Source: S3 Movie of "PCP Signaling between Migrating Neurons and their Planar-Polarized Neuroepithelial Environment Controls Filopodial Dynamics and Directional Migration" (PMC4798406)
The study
Facial branchiomotor neurons (FBMNs) are born in hindbrain rhombomere 4 of the zebrafish embryo and normally migrate posteriorly to rhombomere 6. The authors transplant cells between wild type and PCP mutant embryos (vangl2 or fzd3a) and film single neurons, to ask what these genes do in the neuron and in the surrounding cells.

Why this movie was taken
It is the wild type control, a wild type donor neuron in a wild type host. The donor carries Tg(isl1:mTFP), a membrane-localized teal fluorescent protein, shown here in grey; host cells are not labelled with it. Live spinning-disc confocal imaging, z-stacks at 1 µm steps, embryos about 24-30 hours post-fertilization. Single panel, 30 frames, 30 s apart, about 15 min in total, played at 4 frames per second. No clock or scale bar is visible. The related figure has anterior up and medial right; the movie is probably the same, but this is not stated. Which rhombomere the cell is in is not stated.

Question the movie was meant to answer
What membrane protrusions does a wild type FBMN make in a wild type environment, where on the cell, how long are they, and how do they change over time?

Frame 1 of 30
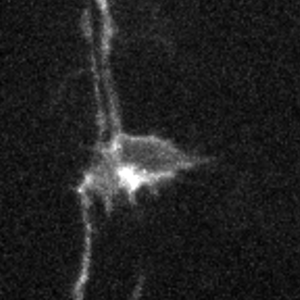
A facial branchiomotor neuron sits in the hindbrain with its membrane outlined by isl1:mTFP. From other work, these neurons leave rhombomere 4 with a leading side facing posteriorly and an axon trailing toward the rhombomere 4 exit point. They explore surrounding neuroepithelium with actin-driven protrusions, and PCP proteins such as Vangl2 and Fzd3a act both in the neuron and in its neighbours. Here both are wild type, so the movie sets the baseline for where protrusions form, how long they get and how long they last. Because the host is unlabelled, the neuron's fine processes stand out.

The neuron is already polarized, assuming anterior is up and medial right. The soma tapers to a thin medial point, while short filopodia-like protrusions project from its posterior edge, and its lateral side spreads into a thinner, sheet-like region. The anterior edge of the soma is smooth. The intense patch at the posterolateral soma is probably stacked or folded membrane, or reporter in the secretory pathway. Two long processes run anteriorly; at least one is probably this cell's trailing axon, the other possibly from another donor neuron. A long posterior process meets the lateral sheet. It is more likely a passing axon than a leading process, because these neurons were described as moving in an amoeboid manner without a prominent leading process, often along earlier axons (PMC2857861). One frame cannot show whether the cell is moving.

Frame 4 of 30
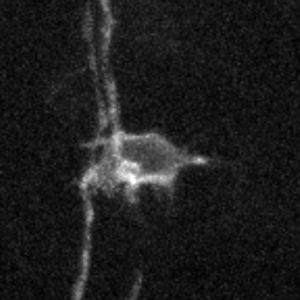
The neuron is remodelling its edge within tens of seconds while its soma holds position, so over these 90 s it is probing its surroundings without measurable migration. The posterior protrusions turn over individually: the one beneath the lateral sheet shortens within the first 30 s, the one below the intense patch persists, and the posteromedial edge becomes an angular corner with two new short protrusions by frame 2. Such speed fits filopodia driven by actin polymerization at their tips and retrograde flow. Actin is not labelled here, but a LifeAct-GFP-expressing neuron from the same study has actin-rich filopodia.

Protrusion is not confined to the posterior side. A thin lateral thread at the level of the anterolateral corner is already long by frame 3, about a third of the full body width, then is shorter but brighter at frame 4. It crosses the lateral anterior process, so it could arise from that process or from the soma. A fainter, curved thread leaves the same process farther anteriorly, so shafts seem to probe as well as somata. The medial taper narrows into a dense tip with a faint thread beyond it. The anterior edge stays smooth. The intense patch loosens into a curved, ring-like form, consistent with a membrane fold or internal compartment. The lateral anterior process now seems to line up with the posterior one, making a passing axon still more likely.

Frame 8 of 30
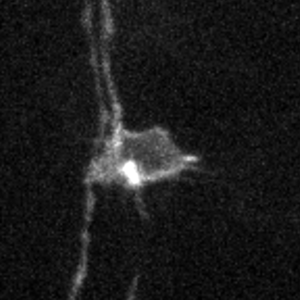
The neuron is consolidating its posterior exploration into one main filopodium while withdrawing others. The protrusion below the intense patch lengthens and tilts medially over the first minute, then holds its reach but thins and dims by frame 8. The posteromedial protrusion broadens briefly, narrows to a thread and is gone within 2 min, leaving a straight oblique edge. The lateral sheet loses its ragged posterior fringe, and the lateral process at the anterolateral corner fades early. Actin assembly probably outpaces retrograde flow in the surviving filopodium at first, and falls behind in those that retract.

The medial taper shortens into a bead, then re-forms as a short tip with faint new threads beside it, so the medial pole is still probing. The anterior edge becomes slightly concave but makes no filopodia. The patch compacts and brightens, possibly as membrane gathers at the filopodium's base, though overlap in depth could contribute. The soma still shows no clear net movement.

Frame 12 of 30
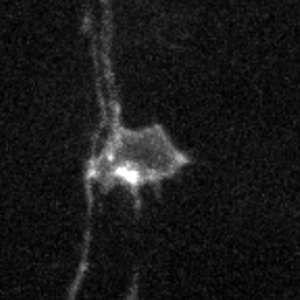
The neuron is shifting protrusive activity back to its posterior side after a brief burst at the medial pole. There, a thin filopodium extends and a second joins it about a minute in, but both are gone 30 s later, leaving a blunt and then pointed tip. Faint lateral threads appear at about the same time and are just as brief. The main posterior filopodium outlasts them: it shortens, straightens and thickens, then thins again without being lost, so its earlier dimming was not the start of full withdrawal. By frame 12 a new short protrusion arises posteromedially and the lateral sheet has a ragged posterior fringe again. Longer survival may reflect adhesion or better-sustained actin assembly, neither labelled here.

The intense patch stretches anterolaterally, then leaves a small separate spot, more like mobile membrane or vesicles than a fixed fold. A gap opening in the sheet shows the lateral process running nearly continuously past the soma, favouring a passing axon, while the other anterior process joins the soma and is probably its own axon. The soma has not advanced.

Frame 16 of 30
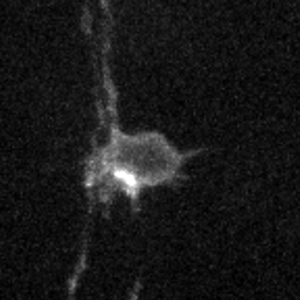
The neuron has reopened its medial pole to exploration while keeping its posterior protrusions, so the shift toward the posterior side described at frame 12 was only brief. The tapered tip makes a faint thread at frame 13. It then blunts, and a thin process appears from the posteromedial edge at frame 15. By frame 16 that process is only a stub, the medial side has rounded, and a distinct filopodium points anteromedially, reaching about 40% of the full body width if its faint end is included. The rounding suggests that the taper's membrane and cortex were redistributed, probably as local tension or adhesion relaxed.

Posteriorly, the short posteromedial protrusion withdraws within about a minute, but the main filopodium survives on a broader, wedge-shaped base continuous with the intense patch. The lateral sheet spreads posteriorly and its fringe grows into finger-like extensions, consistent with filopodia emerging from a lamellipodium-like edge. The anterior edge makes no filopodia. It had crept slightly anteriorly by frame 12 and now slides back to about its starting level, while the posterior edge also shifts a little posteriorly. That is too small to call an advance.

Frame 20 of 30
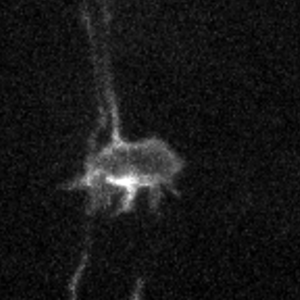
The neuron is now concentrating protrusion along its posterior side and giving up its medial probe. The anteromedial filopodium shortens to a stub within a minute and is gone by frame 20, so this reach was also transient. The main posterior filopodium instead thickens within 30 s into a stout, membrane-rich protrusion, then tilts laterally and splays at its tip, perhaps by branching or gripping a neighbour. A second broad protrusion emerges posteromedially from about frame 18, with a thin oblique filopodium beside it by frame 20, while fingers persist below the lateral sheet. Faint lateral threads give way to a distinct lateral process, so protrusion is not exclusively posterior.

The intense patch spreads medially into a band along the posterior cortex, probably delivering or folding membrane where protrusions arise. The soma flattens slightly as its anterior edge and axon base shift posteriorly, but the posterior edge barely advances, suggesting shape change rather than clear migration.

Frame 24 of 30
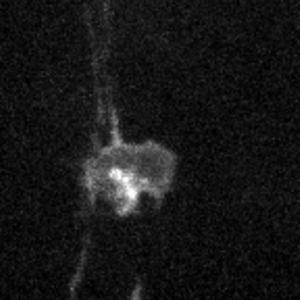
The neuron is merging its posterior protrusions into one broad, membrane-rich outgrowth while withdrawing its side probes. The main protrusion first shortens to a stout stub over about a minute, then re-extends with a lateral tilt, and by frame 24 a fainter web fills the space between it and the lateral sheet. This suggests that a broader, lamellipodium-like front is forming beside the filopodia, probably through more branched actin assembly, though actin is unlabelled.

The lateral process is lost by frame 22. Posteromedially, the broad protrusion gives way to a thin filopodium that shortens to a stub, while a thin medially directed process at the corner thickens by frame 23 and is gone 30 s later.

The intense patch rotates from a cortical band into an oblique streak running into the main protrusion, strengthening the case that membrane is redistributed there. The cell body is moving as well as rounding: its anterior and posterior edges both shift posteriorly, by roughly a tenth of the soma's depth, as the medial pole draws in. The body now fills much of what was the thin lateral sheet, so the axon leaves the middle of its anterior edge instead of the lateral corner. This is probably the start of a small posterior and lateral advance.

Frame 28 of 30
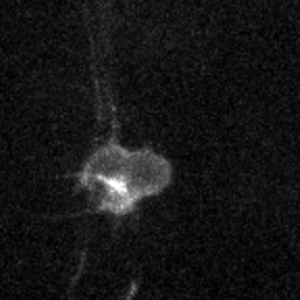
The neuron is now sending long, thin filopodia from its broad posterior outgrowth and lateral corner, so filopodial and sheet-like protrusion coexist. A laterally directed filopodium appears at the outgrowth's tip by frame 25 and lengthens to slightly more than half the full body width by frame 28. A similar one, about half a body width long, springs from the lateral corner by frame 27, then is mostly withdrawn 30 s later. A faint posterior thread reaches out at frame 26 and shortens quickly, while the posteromedial stub is absorbed into a smooth edge.

The outgrowth widens as the intense patch withdraws from its tip to its base, so bright membrane is not needed at the tip for filopodia to grow. The soma becomes two-lobed, with an anterior notch by frame 28. Local cortical contraction or nuclear repositioning could cause this, though an overlapping labelled cell cannot be excluded. The outgrowth's posterior limit stays put, but the body closes on it: the anterior and posterior edges of the medial soma both shift posteriorly by about a seventh of the soma's depth in 2 min. This is most simply read as the soma moving toward an outgrowth that is already in place, although rotation of the cell in depth could contribute.

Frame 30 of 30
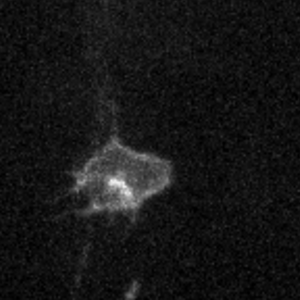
The neuron is pulling its two lobes back into one angular soma while keeping its posterolateral side exploratory. The anterior notch flattens within 30 s and is gone by frame 30, so frame 28's overlapping second cell is less likely and a transient cortical deformation more so. The cell body draws to a point at the axon base and its medial side becomes angular, probably as cortical tension is redistributed.

The outgrowth spreads laterally, and a faint web joins it to the lateral corner at frame 29 before partly opening again. Its long filopodium keeps most of its reach while its base broadens into a tapered protrusion, so only the outer part is still thin; this looks like a filopodium being filled from behind. The lateral corner sends out a new posterolateral filopodium at frame 29 that is already fading 30 s later, while a short posterior filopodium becomes distinct at the posteromedial corner. The intense patch bends into a dimmer arc.

In this last minute the body edges hardly move. Over about 15 min, though, this wild type neuron has favoured posterior and lateral protrusion, with brief medial probes, and its body has shifted posteriorly by about a third of its depth, and laterally. Published mean speeds of 0.11-0.17 µm/min (PMC2857861) predict only about 2 µm in this time, so a small shift is what a migrating neuron should show.

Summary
Facial branchiomotor neurons probe the neuroepithelium with membrane protrusions, probably built by actin assembly and removed by retrograde flow; known PCP signalling acts in both neuron and neighbours, although this movie labels only membrane. At 0 min the neuron has a medial taper, a smooth anterior edge, a lateral sheet and short posterior filopodia. By 3.5 min one filopodium dominates posteriorly. Brief medial probes follow, including an anteromedial filopodium at 7.5 min that is gone by 9.5 min. The posterior filopodium thickens, and by 11.5 min forms a broad outgrowth that then sends out long lateral filopodia (12-14.5 min). Meanwhile the medial taper is absorbed and the soma fills the lateral sheet, becomes briefly two-lobed, then angular. For about 6 min the body stays in place, its anterior edge even creeping anteriorly. It then shifts posteriorly and laterally, both its edges ending about a third of a soma depth posterior to where they began, while nearby labelled processes show no matching shift. This is probably a small migratory advance, and about as much as published mean speeds of 0.11-0.17 µm/min (PMC2857861) would allow in 15 min; rotation in depth could contribute.

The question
Partly answered. This wild type neuron makes filopodia and broader, sheet-like protrusions, mainly on its posterior and lateral sides (frames 1, 16, 24, 30). It also makes medial probes (frames 8, 10, 16), but I saw no clear filopodia along the free anterior edge. Most filopodia are well under half the full body width; the longest reach about 40% (frame 16) to slightly over half (frames 27, 28). Some early lateral threads (frames 3, 10) could come from the neighbouring axon instead. Many last 30 s to 2 min, whereas the main posterior protrusion persists for many minutes while changing form. Absolute lengths need a scale, shorter lifetimes need faster imaging, and directional bias needs more cells, confirmed orientation and mutant comparisons. Thin processes fade more than the soma by the end, so faint late filopodia may be missed.

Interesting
1. The neuron loses its medial taper as its posterior outgrowth broadens and its body shifts posteriorly and laterally (frames 1, 16, 24, 30). It may release a medial contact and reuse that membrane or cortex posteriorly. Confidence is moderate for the sequence, low for the link. Test: label actin, myosin and cadherin, and laser-cut the taper.

2. The intense patch stays near the posterior outgrowth and moves posteriorly and laterally with the body, though it is not always at the outgrowth's tip (frames 8, 24, 30). It could be folded membrane or a secretory compartment supplying the front. In other work, centrosomes of these neurons turn from medial to the anterior-posterior axis once the neurons contact the ventral basement membrane (PMC2857861), so a compartment near the centrosome could sit there. Confidence is moderate for the association, low for identity. Test: co-label Golgi, centrosome and recycling endosomes, and examine single z-planes.

3. The lateral sheet lies along a probable passing axon, and late filopodia emerge nearby (frames 16, 30). In other work, later neurons migrate along earlier axons (PMC2857861), and ablating the pioneer neuron or its axon disrupts followers (work cited in PMC5055392), so contact could favour lateral protrusion. Confidence is low; overlap in depth is possible. Test: label axon and neuron differently, then ablate the axon and map protrusions.

